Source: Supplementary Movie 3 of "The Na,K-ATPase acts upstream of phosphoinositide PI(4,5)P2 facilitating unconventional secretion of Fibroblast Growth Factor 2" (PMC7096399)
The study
FGF2 leaves cells without the ER/Golgi route, by crossing the plasma membrane directly. The authors study how FGF2, the Na,K-ATPase α1 subunit and the membrane lipid PI(4,5)P2 take part, using binding assays, simulations and live imaging of FGF2 variants.

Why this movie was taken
It belongs to the live-cell imaging of FGF2 variants. Living CHO-K1 cell lines express GFP fusion proteins and are filmed by TIRF microscopy, which detects GFP fluorescence close to the plasma membrane; white spots are GFP particles. Six panels, left to right as labelled: FGF2-GFP (wild type); K127Q/R128Q/K133Q (changes in the PI(4,5)P2-binding site); the same triple change plus K54E; plus K60E; plus K54/60E (K54 and K60 are surface lysines under test); and GFP alone. Thin lines appear to outline cells, though the caption does not explain them. Background fluorescence was subtracted. 100 frames, 100 ms apart, about 10 s, with a clock at lower left. Scale bar 6 µm.

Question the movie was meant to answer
Do the number and behaviour of GFP particles near the plasma membrane differ between these FGF2 variants, and how do they compare with GFP alone?

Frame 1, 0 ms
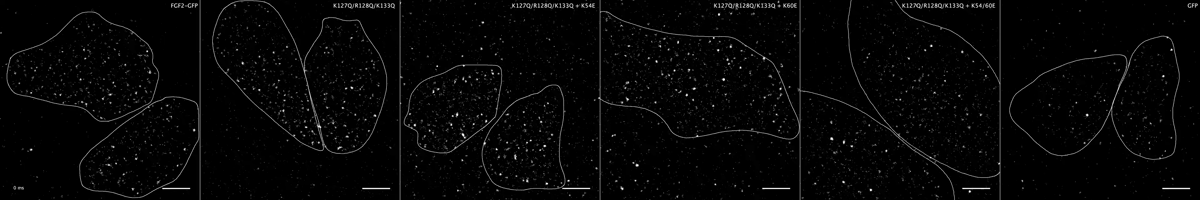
These CHO-K1 cells make FGF2-GFP as a soluble cytosolic protein with no signal peptide, so it has to be recruited to the inner face of the plasma membrane before it can leave. In earlier work, FGF2 contacted the cytoplasmic part of the Na,K-ATPase α1 subunit, bound PI(4,5)P2 through a basic patch including K127, R128 and K133, oligomerised into a membrane-spanning pore, and was captured outside by heparan sulfates [PMC10945597]. The variants weaken the lipid site, then reverse the charge at K54, K60 or both, presumably to test whether these lysines give FGF2 a second, α1-dependent hold on the membrane.

At this first instant the triple mutant is as densely spotted as wild-type FGF2 (both roughly 30 particles per 100 µm² of footprint), so losing these lipid contacts has not emptied the membrane zone. Adding K54E (about 40) or K60E (about 29) does not empty it either. The double lysine variant already stands apart, with about 17 per 100 µm², close to the right-hand GFP-alone cell (about 16) and above the left-hand one (about 9). Many particles also sit on the glass beside the K54E and K60E cells, about 10 per 100 µm² against roughly 1 beside the wild type and triple mutant, so part of the signal in those two panels may not be membrane-bound FGF2. Expression may differ between lines, and one frame cannot separate bound molecules from passing ones; persistence over the next frames will help.

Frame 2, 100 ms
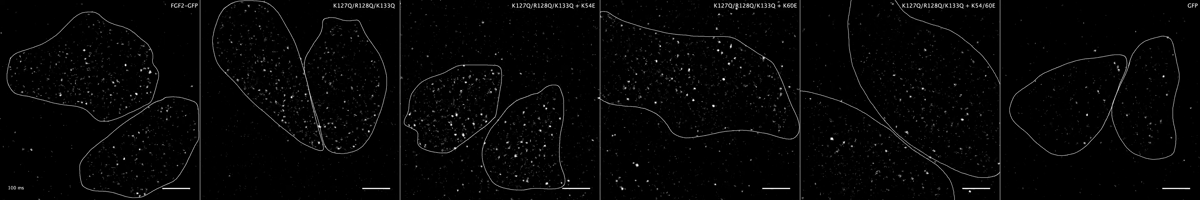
FGF2 particles at the membrane are already turning over within a single 100 ms step. In the triple-mutant cells, about two thirds of the faint particles vanish and others appear elsewhere, and the right-hand cell looks sparser. One of its bright pair disappears and the other dims, while some spots near the cells' shared border and lower edges stay in place. Wild-type FGF2 loses its faint particles at the same rate, so this rapid exchange is not a sign of the weakened lipid site. It suggests a mixed population in both: many brief visits, plus a few more stably held molecules or small clusters. The longer-lived ones could be held by α1 or by lipid contacts, but this frame cannot tell which. Disappearance could mean unbinding, lateral movement, blinking or bleaching, and the faintest spots are also the least reliably detected.

Most bright particles survive the step in wild type, K54E and K60E, so neither single lysine change visibly abolishes holding. Where both lysines are reversed, more than four fifths of the faint particles are lost, and with GFP alone nearly all are, consistent with weaker contacts. Some bright spots outside the cells also persist, so persistence alone does not prove α1 binding.

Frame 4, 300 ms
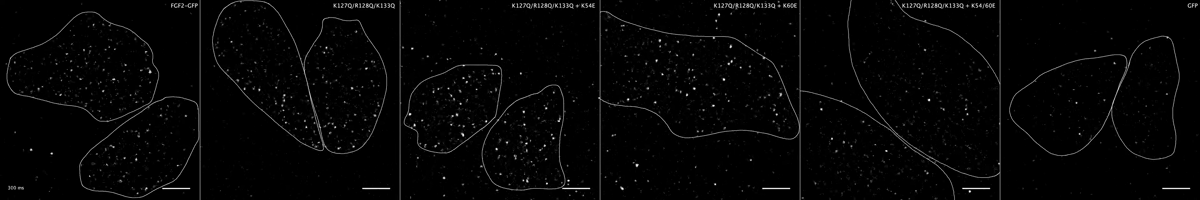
K54E FGF2 shows both long holds and brief visits in the same cells. Several bright particles keep their positions through three consecutive frames, including a close pair in the left cell and another low in the right cell. A freely diffusing cytosolic protein would usually cross microns in 100 ms, so these particles are probably tethered. Others fade or vanish, while one faint spot in the right cell brightens and stays, consistent with a new arrival joining it, though blinking could do the same. If these tethers are α1, K60 and neighbouring contacts may still hold FGF2 when K54 is reversed; residual lipid binding or clustering remain alternatives.

The lines now separate. Wild-type, K54E and K60E cells keep nearly all their bright particles from 100 to 300 ms, whereas the double-mutant cells lose almost half (38 to 21) and the right-hand GFP-alone cell loses all but one of eight within the first step. That fits weaker retention without both lysines, but bleaching and expression are uncontrolled, and all panels thin somewhat at the start. A spot just outside the K54E cell brightens then dims in place, so neither brightness changes nor immobility alone identify membrane binding.

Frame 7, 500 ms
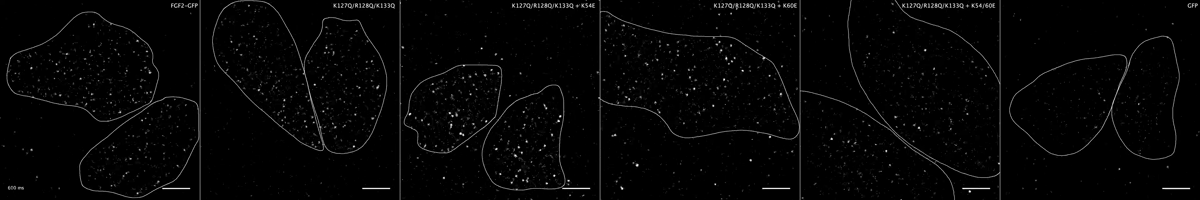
By 600 ms on the movie's clock, K54E FGF2 is still being recruited to the membrane zone, and some newcomers stay. In the left cell, a close pair holds its position throughout while a third particle appears beside it at 400 ms and remains. Another settles next to a held particle at 500 ms. In the right cell, two arrivals at 400 ms also last, while a neighbour fades away. Holds of at least 200 to 300 ms without the full lipid patch or K54 suggest other contacts, perhaps K60 with α1, though residual lipid binding or clustering could contribute.

Some right-cell particles dim or vanish and then return at the same spot. Blinking of a tethered GFP, or rapid rebinding, would explain this, so a disappearance need not mean release.

Wild-type and K60E cells remain well populated. In the double mutant, a bright particle in the upper cell is gone by 500 ms, leaving mostly faint ones. GFP alone gives two contrasting spots: a bright one at the cell border lasts a single frame, while one just inside the left cell near the shared border stays through all four. A freely diffusing GFP would blur out within 100 ms, so both probably reflect sticking or aggregation, and GFP can be held still without any FGF2 contact.

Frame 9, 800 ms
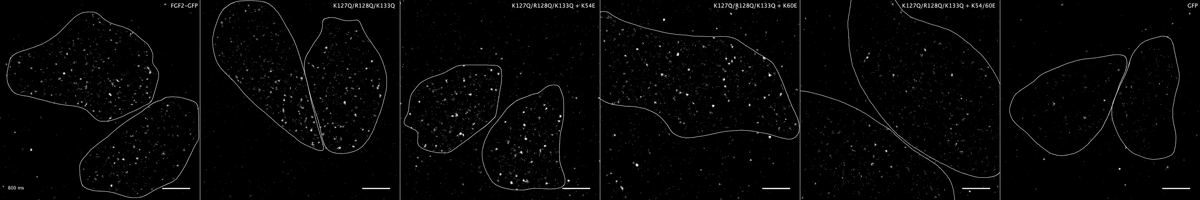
K60E FGF2 now shows the same split as K54E: some molecules stay put while others leave within a frame or two. At least five bright particles in this cell hold their positions through the interval, including one low in the cell that barely changes, while two comparably bright neighbours are gone within one step. One newcomer settles and stays for the next frame, and a held particle in the upper part brightens in place, perhaps from a second FGF2 joining it or a GFP recovering from a blink. Reversing K60 therefore does not abolish holding; K54 may still contribute, though residual lipid binding is not excluded.

The double mutant is mixed too. The brightest particle in its upper cell is lost by the next frame, but another higher in that cell stays bright at one site through all three frames, so reversing both lysines makes held particles fewer rather than impossible. GFP alone remains sparse, with its one particle beside the shared border still in place. Outside the K60E cell, a particle also appears and brightens in place, so molecules on glass can mimic recruitment.

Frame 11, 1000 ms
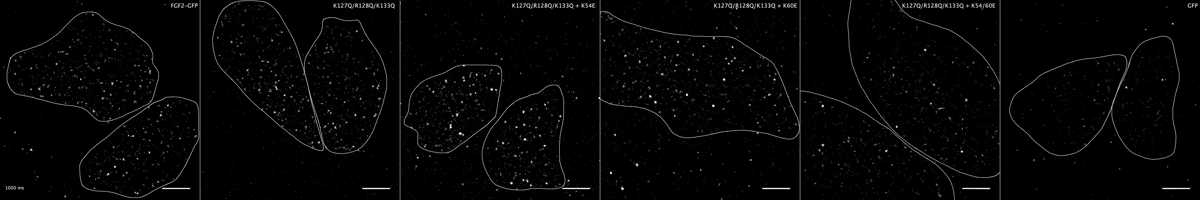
Triple-mutant FGF2 is not just passing through the membrane zone: some molecules hold there despite the weakened lipid site. In the right-hand cell, one bright particle and another near the lower edge keep their positions across the interval, and a site in the upper part has been occupied in every frame since the start, 1.0 s. Beside the shared border, one particle holds, a faint neighbour brightens in place, and a third arrives at 900 ms and remains. Binding to α1 through K54 and K60 would fit, but residual lipid contacts or self-association could also hold them.

Release or signal loss runs alongside. Another bright particle in that cell dims over two successive steps without moving, as expected if a small cluster loses fluorescent members, though bleaching, blinking or a change in depth would look alike. In the left cell, a close pair persists to 900 ms and is gone by 1000 ms.

The double mutant weakens the α1 reading: one particle in its upper cell has also stayed at the same site since 0 ms, and a second brightens and holds to 1000 ms. A one-second hold can therefore occur without either lysine. GFP alone stays sparse and faint.

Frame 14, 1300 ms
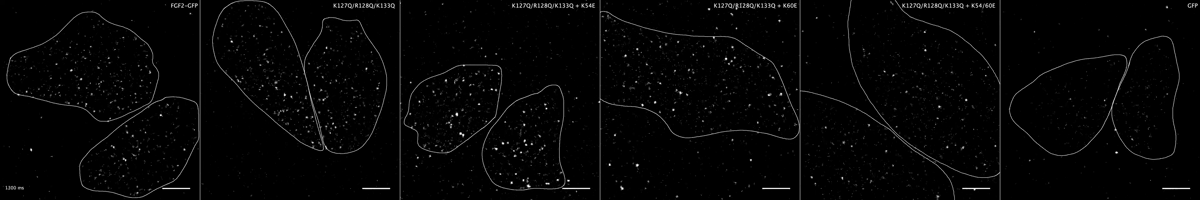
K54E FGF2 shifts toward the middle of its right-hand cell. The cell's bright particles stay near 30, but those in the middle rise from about 8 at 1000 ms to about 15 at 1300 ms. Two particles there dim at 1100 ms and are bright again at the same place by 1200 ms, and a newcomer beside one of them stays through 1300 ms. Just above the lower edge, one arrival from 1100 ms and another from 1200 ms also remain, while a bright particle seen at 1200 ms is gone one step later. Higher up, another alternates between dim and bright without moving.

Such returns suggest tethered molecules whose GFP blinks, or repeated binding at a favourable site, rather than release each time. A particle near this cell's left edge has been at its site in every frame since the start, extending the observed hold to 1.3 s. With numbers this small, local crowding could reflect clustered binding sites or chance.

The double mutant remains mostly faint and GFP alone sparse. A spot just outside the GFP cells persists from 1100 ms, again showing that immobility alone does not prove recruitment.

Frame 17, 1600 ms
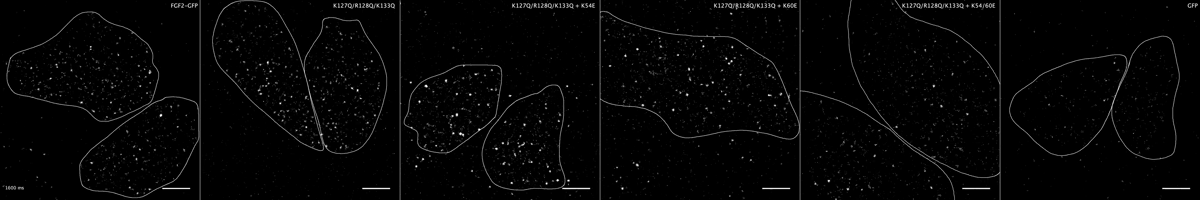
Triple-mutant FGF2 can stay at one site for about a second. In the right-hand cell, a particle near the outer edge that arrived at 600 ms is still there at 1600 ms, and one near the shared border and another near the lower edge keep their places from 1300 to 1600 ms. Across the border, a newcomer at 1400 ms stays through 1600 ms, and a particle higher in the left cell brightens in place and remains. Stable α1 contacts through K54 and K60 could explain this, although residual lipid binding or oligomerization would also hold FGF2 still.

The rest is briefer: a little under half of the brighter sites are occupied through all four frames. A bright particle in the lower left cell is conspicuous only at 1500 ms, probably a short visit. Another is bright at 1300 ms, lost at 1400 ms, back at 1500 ms and gone again, which suggests GFP blinking or rebinding at one site.

Wild-type FGF2 and both single-lysine variants remain well populated over this interval. Double-mutant particles are mostly faint, and GFP alone stays sparse, with two bright spots that appear at 1500 ms and are gone by 1600 ms.

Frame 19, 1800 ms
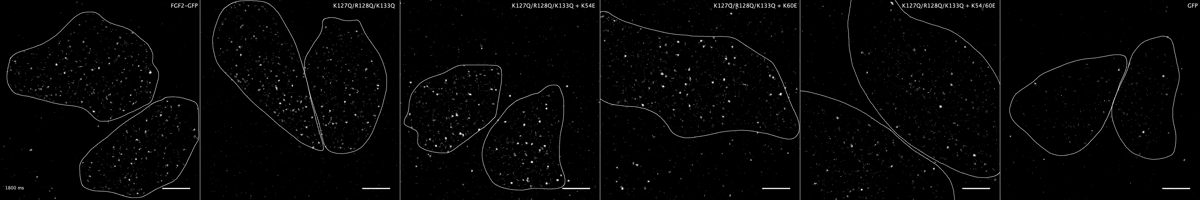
K54E FGF2 keeps a subset of molecules tethered while the rest of its membrane population turns over. In the left cell, two close pairs and a particle at the lower right edge stay in place from 1600 to 1800 ms. Another particle dims at 1700 ms and recovers at the same spot, as blinking or rebinding would produce. A bright neighbour holds until 1700 ms and is largely lost one step later, while others appear low in the cell. Without K54 and the full lipid patch, K60 with α1, residual lipid binding or self-association could still provide these holds.

The right cell's central group peaks at about half of its bright particles at 1600 to 1700 ms and only begins to thin at 1800 ms, so whether the crowding marks lasting binding sites is still open.

In the double mutant, a small group in the upper cell is bright only at 1700 ms, consistent with brief visits, but two other particles there keep their sites through the interval. GFP alone remains sparse, though a bright particle lands in the left cell at 1700 ms and is still there at 1800 ms. Spots on the glass beside the K54E cells also persist, so stillness remains insufficient proof of membrane binding.

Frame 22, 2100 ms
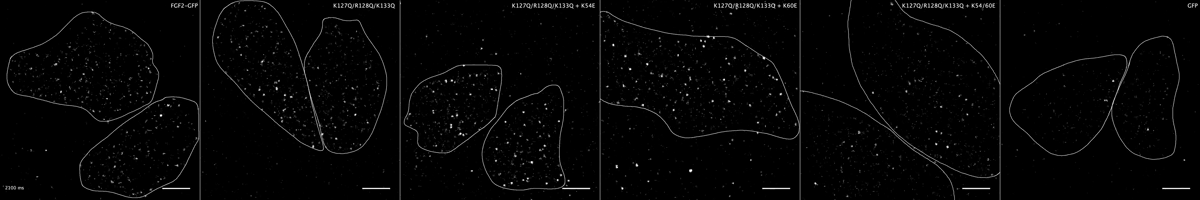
K54E FGF2 can be held near the membrane for about two seconds. In the left cell, one of the close pairs noted at 1600 ms remains in place at 2100 ms, and both of its sites have been occupied in nearly every frame since the recording began. Between the pairs, a spot that had faded at 1800 ms is bright again at 1900 ms as an elongated particle or tight pair and stays; the same site was already bright from 100 to 600 ms, so this is a return to a used site rather than a first arrival. One newcomer low in the right cell lasts through 2100 ms. Elsewhere in that cell a bright particle fades at 1900 ms, then recovers at the same site, again like blinking or rebinding.

Not every contact is fixed. Above one held pair, a spot joined to it by a short streak appears only at 1900 ms, possibly a molecule sliding about a micron along the membrane during the exposure, or just neighbours overlapping.

In the double mutant, part of a bright group in the upper cell at 2000 ms fades by 2100 ms, while at least three particles there hold through the interval. GFP alone remains sparse, but its bright left-cell particle stays to 1900 ms before vanishing in one step. One spot on the glass beside the K54E cells persists throughout, so even these longer holds cannot alone establish α1 binding.

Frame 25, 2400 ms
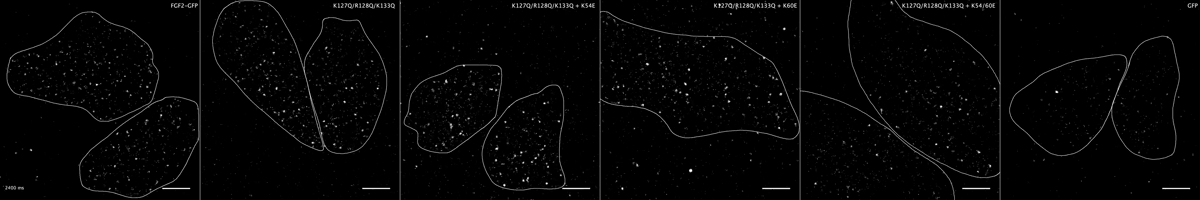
K60E FGF2 is turning over at the membrane while a subset of its molecules stays tethered. In the right half of this cell, at least six particles, including one close to the right border and two toward the lower left, keep their places from 2100 to 2400 ms. Two others higher up also stay, brightening in place by the end, perhaps because another FGF2 joins them or a dim GFP recovers.

Around them, a bright central particle dims at 2200 ms and is then lost, another disappears by 2300 ms, and an arrival low in the cell lasts only from 2200 to 2300 ms. A particle at the upper right border nearly vanishes, then returns at the same site, so blinking or rebinding again mimics release. K54 with α1, residual lipid binding or self-association could provide the longer holds.

A spot on the glass beside this cell also appears at 2200 ms and stays. GFP alone shows one bright particle near the shared border at 2100 and 2200 ms and another at 2400 ms. The dimmer one just inside the left cell, which had recurred at one site since the first frame, is lost at 2300 ms after 2.2 s. Even GFP without FGF2 can therefore linger, though rarely.

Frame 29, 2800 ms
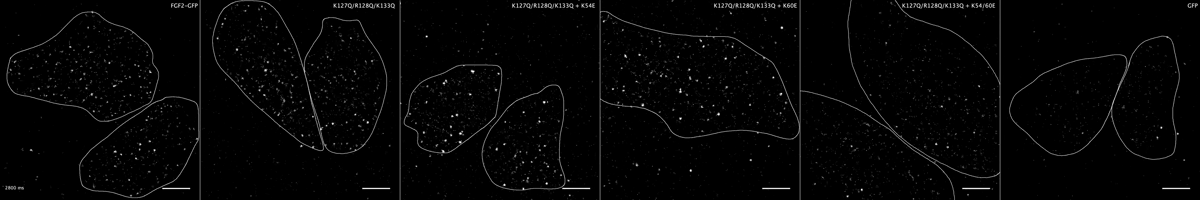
K54E FGF2 is both holding on and turning over, and now the balance differs between its two neighbouring cells. In the left cell, a close pair keeps its place from 2400 to 2800 ms, while another particle dims at 2700 ms and recovers at the same site. Near that cell's lower edge, several particles become bright only at 2800 ms, so whether they have really docked is still open. In the right cell, particles at the lower edge and in the upper half also last the full 400 ms, but another fades stepwise and is essentially gone by 2800 ms, and the lower centre thins. Gradual loss could reflect departure from a small cluster, bleaching or movement out of the evanescent field.

In the double mutant's upper cell, bright particles fall from 24 to 11 between 2400 and 2500 ms. Among those lost is one that had stayed at the same site since the recording began, about 2.4 s, and its disappearance within one or two frames looks like release or bleaching of a single molecule. At least four others keep their places through the whole interval. The double mutant therefore combines many brief visits with a small held population, so K54 and K60 are not needed for every long hold. GFP alone loses its bright particle by 2500 ms.

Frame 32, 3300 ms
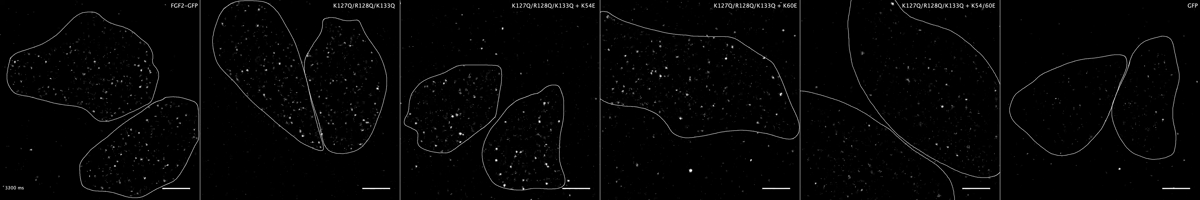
K54E FGF2 is held at some sites while neighbouring molecules exchange. In the left cell, a close pair and a brighter particle nearer the shared side keep their positions from 2800 to 3100 ms on the movie's clock. The particles that lit up near the lower edge at 2800 ms now separate into different fates: one at the border is gone by the next frame, another dims but stays, and a third fades, returns at the same spot and is lost by 3100 ms. Only some of those arrivals were therefore lasting contacts. In the right cell, two particles also last throughout, one newcomer settles low in the cell, and another appears, vanishes and reappears in place, as blinking or rebinding would do.

These holds persist without K54 and with a weakened lipid site, so K60 with α1, residual lipid binding or self-association remain candidates. Double-mutant particles are mostly faint, but at least two in the upper cell keep their sites, so a hold does not require either lysine. GFP alone is sparse. A spot on the glass below the K60E cell stays bright throughout, so stillness is still not proof of α1 binding.

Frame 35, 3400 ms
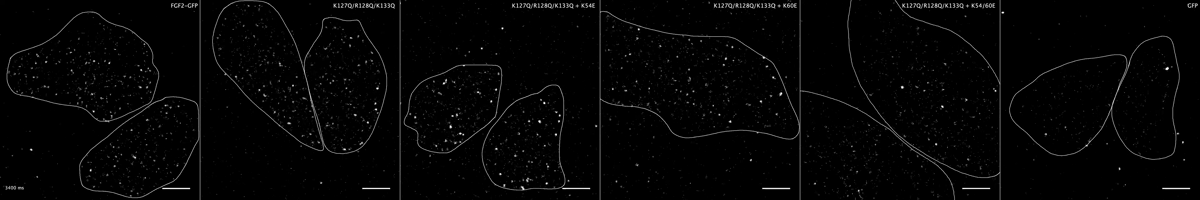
K54E FGF2 keeps some contacts while exchanging others within a fraction of a second. In the left cell, the close pair near the lower border stays throughout, and a newcomer near the shared side arrives and remains. In the right cell, two particles near the left edge start out held, but only the upper one is left by 3400 ms. A tight row of particles in its lower centre forms briefly and then disperses, so that cluster was not a lasting docking site. Two other particles fade and return at the same place, again fitting blinking or rebinding.

The controls limit what a hold can mean. A bright GFP-alone particle near the cell border strengthens in place and lasts into the next frame, so GFP can occasionally linger without FGF2 contacts, though rarely here. The double mutant also retains one particle through a brief dimming. The glass spot below the K60E cell, steady until now, halves at 3300 ms and is gone at 3400 ms, as expected if a small cluster bleaches, blinks out or detaches, so abrupt loss need not be release from the membrane.

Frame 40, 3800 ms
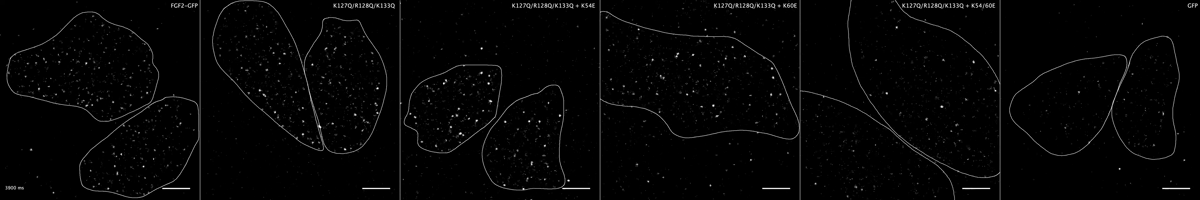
K54E FGF2 keeps some molecules in place for half a second while others exchange around them. In the left cell, a particle near the right edge stays from 3400 to 3900 ms on the movie's clock. In the right cell, two neighbours in the upper half also last, each dimming and recovering in place. A newcomer beside them at 3700 ms remains, while one lower down appears at 3600 ms, looks elongated at 3700 ms, then fades without clearly leaving. That could be two FGF2 molecules losing one fluorophore, or brief local movement. K60 with α1 remains a candidate tether, alongside residual lipid binding or self-association.

The double mutant holds just as long at a few sites: its brightest particle in the upper cell is gone by 3500 ms, but a neighbour stays in every frame to 3900 ms, at a site it has used since about 1400 ms. Whatever fixes it does not need K54 or K60. The lingering GFP-alone particle is lost in one step at 3600 ms, leaving those cells sparse. Both single-lysine variants remain more densely and brightly spotted than the double mutant, but with about a quarter (K54E) to a third (K60E) fewer bright particles than in the first half second, whereas wild type has barely changed.

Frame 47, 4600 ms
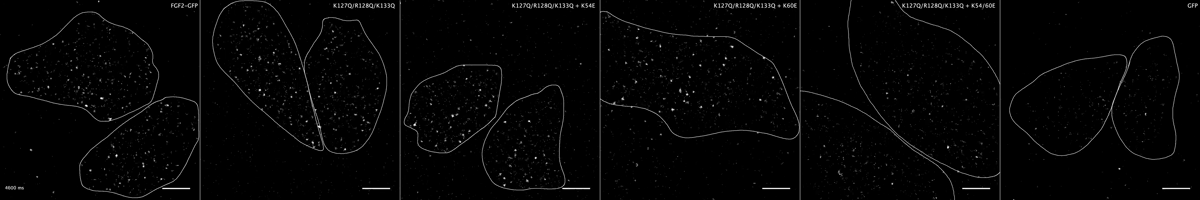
K60E FGF2 returns to the same membrane sites again and again while much of its population exchanges around them. In the left half of this cell, a particle just inside the upper border, another below it and two low down are seen at nearly every sampled moment from 3900 to 4600 ms, with fluctuating brightness. A site nearer the middle has been in use, with dim spells, since the first frame, about 4.6 s. Other sites work intermittently: one in the upper half is bright at 3900, 4100, 4400 and 4600 ms and dimmer in between. Blinking of a tethered GFP would do this, as would repeated binding at one site, so neither continuous occupancy nor release is certain.

Arrivals also differ in fate. One that lights up at 4400 ms is gone in the next frame, while another low in the right half arrives at about the same time and stays. K54 with α1 could support the longer holds, alongside residual lipid binding or self-association.

A spot on the glass above this cell also lasts about half a second. The double mutant ends mostly faint, yet one upper-cell site remains in use through nearly every frame, so long occupancy is not special to variants that keep one lysine. GFP alone stays sparse.

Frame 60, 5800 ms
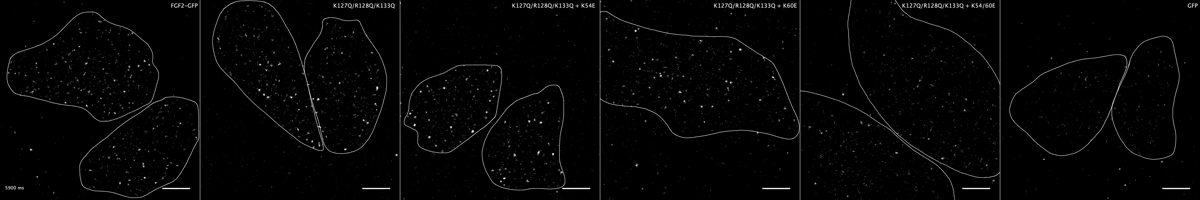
K60E FGF2 keeps certain membrane sites occupied for more than a second while other molecules exchange around them. In the left half of this cell, one particle low in the cell and another just above it are seen at every sampled moment from 4600 to 5900 ms on the movie's clock, with fluctuating brightness. A third site, first bright at 4800 ms, remains in use to the end. Brief visitors include two bright particles at 5700 ms that are soon lost.

PI(4,5)P2 diffuses at roughly 0.3 µm²/s in cells [PMC9698391], so a protein held by one lipid would drift about a micron in a second. Sites this fixed need something slower. α1 held through K54 is one guess, but α1 itself moves freely in neuronal membrane outside synapses [PMC6121408], so an immobilised α1, an anchored oligomer, or FGF2 stuck to the glass or captured outside would fit better than freely moving α1.

The double mutant argues the same way: one upper-cell site stays in use through this interval, more than 4 s after it was first occupied, shifting by no more than a few tenths of a micron. K54 and K60 cannot explain that hold. In its lower cell, a very bright particle at 5600 and 5700 ms is gone by 5800 ms. GFP alone shows several bright spots between 4700 and 5200 ms, nearly all lasting one or two frames.

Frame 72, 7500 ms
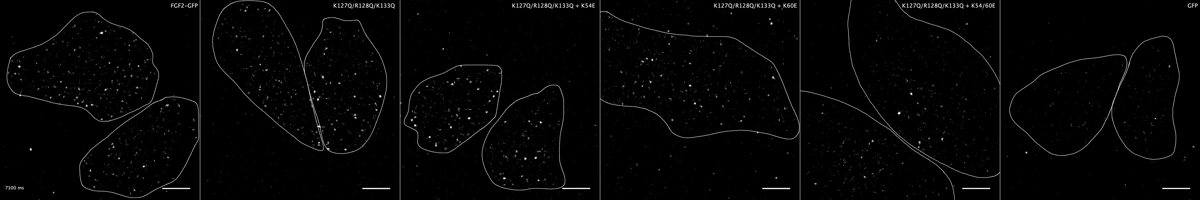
Triple-mutant FGF2 occupies some sites for the whole of this interval, 5900 to 7100 ms on the movie's clock. A particle at the cells' shared border and another at the base of the right-hand cell are seen in every frame. Higher along the border, a third site dims, recovers and is bright again at 7100 ms. A particle at the outer edge of the right cell is also still in use at a site first filled at 600 ms, more than 6 s earlier.

In the left cell, three neighbouring particles keep the same arrangement, each fluctuating in brightness, until the middle one is lost for good at 7000 ms while the two beside it remain. A single loss of this kind fits release or bleaching of one molecule, whereas the fluctuations fit blinking or rebinding. With the lipid patch weakened, α1 bound through K54 and K60 is a candidate anchor, but the border particle could also be FGF2 captured between the cells, and immobile oligomers are possible.

A spot on the glass beside the wild-type cells lasts equally long. In the double mutant, two bright particles stand out in the upper cell at 7100 ms, one near the cell border, their durations unknown; GFP alone stays sparse.

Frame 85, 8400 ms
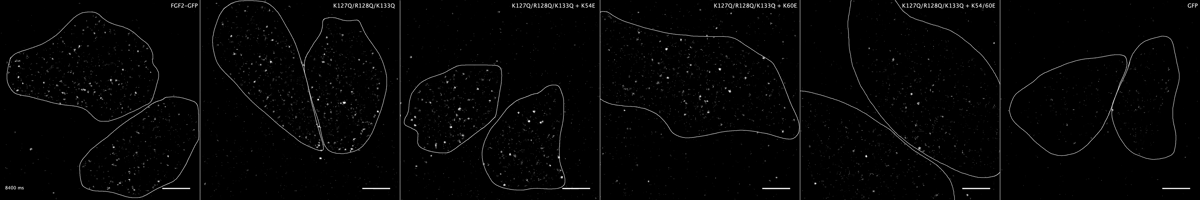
K60E FGF2 keeps capturing molecules at the membrane, and some of the new contacts last. From 7100 to 8400 ms on the movie's clock, a bright particle in the upper half of this cell appears at 7400 ms and holds its place to the end, about 1 s. A dimmer one nearer the upper border is seen for about 1.1 s, and a site lower in the middle is occupied at every frame. A nearby arrival brightens by 7500 ms but is gone by 7800 ms. Several particles light up at 8200 ms; at least three remain at 8400 ms and others are lost, so recruitment and retention look separable. α1 contact through K54, residual lipid binding or self-association could decide which stay.

The double mutant is mostly faint, yet one upper-cell particle that arrived at 7100 ms stays bright in every frame to 8400 ms, about 1.3 s. Its hold is as long and as steady as those in K60E, so what the double mutant lacks is chiefly the number of such contacts. GFP alone has a bright particle only at 8000 ms. The glass spot beside the wild-type cells persists.

